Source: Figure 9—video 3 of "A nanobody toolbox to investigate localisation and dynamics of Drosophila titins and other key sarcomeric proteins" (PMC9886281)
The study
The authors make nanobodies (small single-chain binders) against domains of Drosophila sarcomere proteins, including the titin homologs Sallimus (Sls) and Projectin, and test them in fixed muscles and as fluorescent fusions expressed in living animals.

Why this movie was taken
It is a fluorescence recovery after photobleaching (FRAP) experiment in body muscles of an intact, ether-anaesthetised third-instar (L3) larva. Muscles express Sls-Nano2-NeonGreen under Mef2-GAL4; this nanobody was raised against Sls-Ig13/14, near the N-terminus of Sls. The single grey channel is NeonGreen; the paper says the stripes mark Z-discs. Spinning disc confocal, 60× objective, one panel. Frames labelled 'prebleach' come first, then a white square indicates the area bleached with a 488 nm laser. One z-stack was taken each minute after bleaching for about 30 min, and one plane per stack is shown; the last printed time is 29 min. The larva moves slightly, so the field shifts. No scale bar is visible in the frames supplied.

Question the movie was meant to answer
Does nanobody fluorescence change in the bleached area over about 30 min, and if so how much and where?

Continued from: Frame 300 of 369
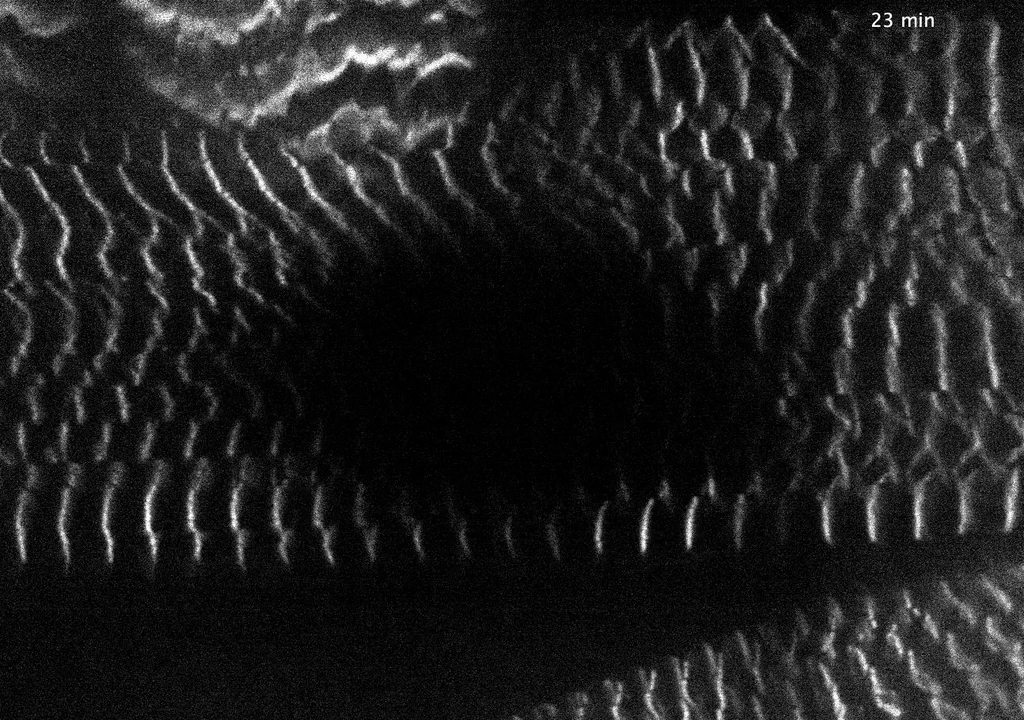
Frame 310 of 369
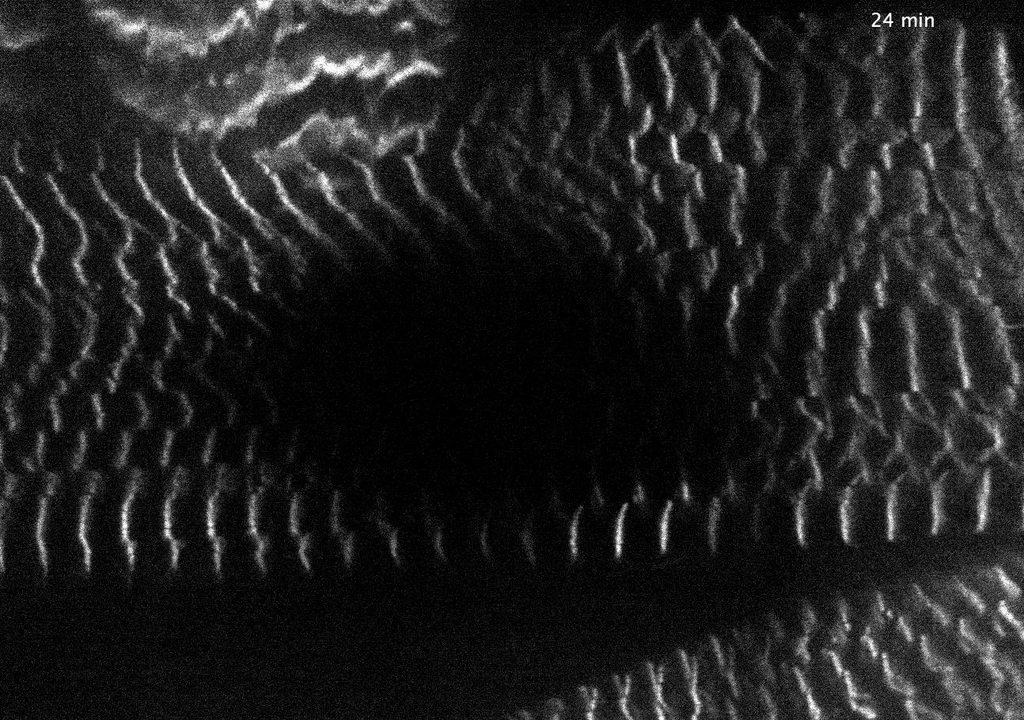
Sls-Nano2 stays with the Z-discs that already held it, and the bleached sarcomeres are no better filled at 24 min. The large fibre and its neighbours are carried along together by more than half a sarcomere, with a slight rotation. Z-disc spacing changes by less than about one percent, so this is probably the larva shifting its body wall and not the sarcomeres contracting.

The bleached patch travels with the myofibrils. Along the fibre's edge, the same very dim Z-disc still sits one sarcomere from a bright one, and the faint profiles inside the border gain nothing beyond their usual minute-to-minute variation. Passive displacement therefore does not visibly redistribute the nanobody. This again fits Sls anchored at its own Z-disc, with nanobody either staying bound or rebinding locally; it does not test whether active contraction would promote exchange, since the muscles remain relaxed.

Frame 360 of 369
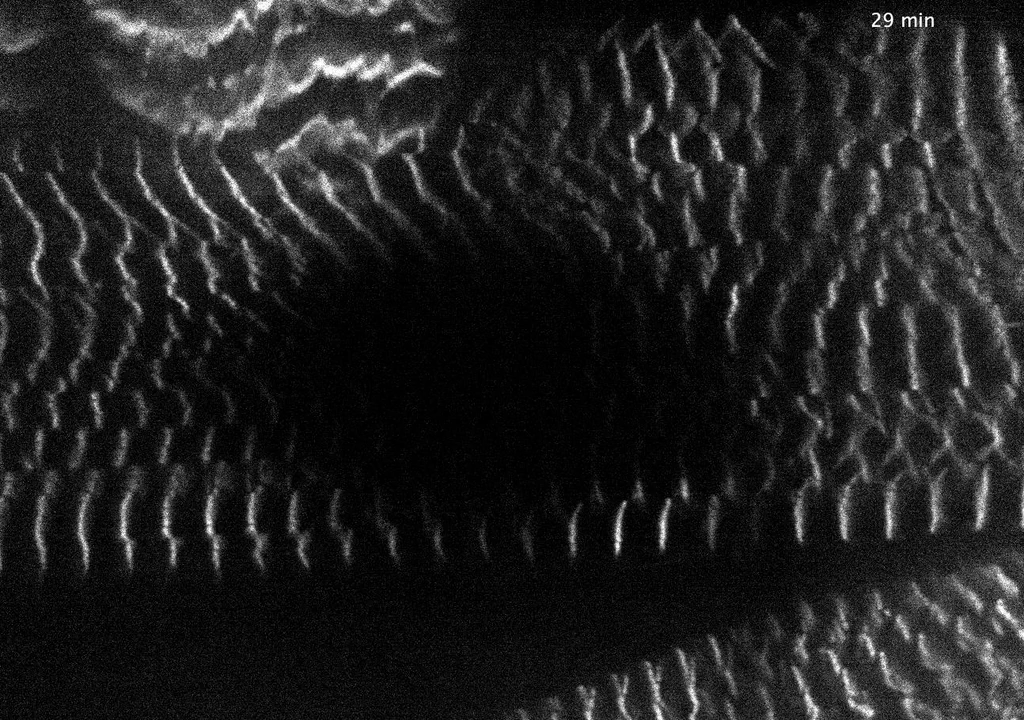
Sls-Nano2 has returned only in traces to the bleached sarcomeres by 29 min. Faint Z-discs now reach well inside the dark zone: their contrast is roughly 5–11% of that of unbleached Z-discs in the outer sarcomeres and about 2% near the centre, slightly more than at 24 min. Sarcomere spacing, position and the surrounding Z-disc pattern barely change after the shift at 24 min, and unbleached Z-discs hold their brightness, so movement explains this last gain poorly. It is probably slow transfer or replacement, strongest near the border, though slow entry of a less-bleached layer is not excluded.

Most nanobody, and by inference most of the Sls carrying it, therefore stays on its own Z-disc for half an hour. This suits an elastic link that must stay anchored at the Z-disc to bear load, but local rebinding of nanobody remains possible, and binding might itself stabilise Sls. In cultured mouse myotubes, Z-disc-labelled titin recovers with a half-life of about 1.5 h and a mobile fraction near 73% (PMC11651650). Simple exchange at that rate would refill roughly 15% in 29 min, so turnover in these intact larval muscles appears slower, as far as a nanobody reports it.

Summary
Sallimus, a Drosophila titin, is known to anchor its N-terminus at the Z-disc and link elastically toward the thick filaments. Sls-Nano2-NeonGreen, which binds near that N-terminus, marked regular Z-discs with little haze between them before bleaching, so most visible nanobody was probably bound. Sarcomeres lengthened by a few percent before the bleach and, along one edge, by about 6% more across it, then kept their length.

By 0 min the bleached sarcomeres had lost both stripes and haze, while spared Z-discs along the fibre's edge showed the lattice still in order. At 1, 4 and 9 min the centre stayed empty, which argues against an abundant mobile pool or rapid exchange between Z-discs. From about 9 min very faint Z-discs emerged inside the borders and slowly strengthened; traces reached the centre by 29 min. Tissue shifts, mainly before 6 min and at 24 min, carried the dark zone along with the myofibrils.

The simplest reading is that most Sls stays anchored at its own Z-disc, with nanobody either remaining bound or rebinding locally, and that transfer or replacement is very slow. The muscles stayed relaxed, so exchange during contraction was not tested.

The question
Nanobody fluorescence recovered only marginally over 29 min. Frame 70 (0 min) gives the starting loss; frames 160, 260 and 360 (9, 19 and 29 min) show the slow return. Two to three sarcomeres inside one border, Z-disc contrast rose from about 2% of that of unbleached Z-discs at 0 min to 5%, 8% and 9%. Inside the opposite border it rose from about 1% to 5%, and near the centre from undetectable to about 2%. Much of this gain came while unbleached Z-discs kept their brightness and shape, so it is probably partly real.

The movie clearly rules out substantial recovery, but only estimates the small one: single planes can drift into less-bleached layers, the earliest images are clipped at black, and haze also rose outside the bleached area. It does not separate Sls turnover from nanobody unbinding or new synthesis, or show turnover over hours.

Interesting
1. Z-discs of the crosswise fibres lie about 1.6 times as far apart as those of the large fibre. Those muscles may be more stretched, and their Sls more extended, or they may be cut obliquely. Confidence is moderate for the spacing and low for the cause; measure sarcomere length in three dimensions with a thick-filament marker.

2. Many Z-discs of the large fibre appeared stepped, branched or looped, and some loops became smooth lines by 12–13 min. These could be staggered myofibrils or perforated Z-discs, a feature of other supercontracting muscles (PMC11936678); fly body-wall muscles are also called supercontractile (PMC11439786). A change of plane explains the smoothing best. Confidence is low; test with whole z-stacks, α-actinin labelling and electron microscopy.

3. The faint return appears strongest near the borders. Nanobody passing between neighbouring Z-discs would do this, but a bleached volume with sloping edges in depth could too. Confidence is low to moderate; sum whole z-stacks over several hours and bleach fixed muscle as a control.

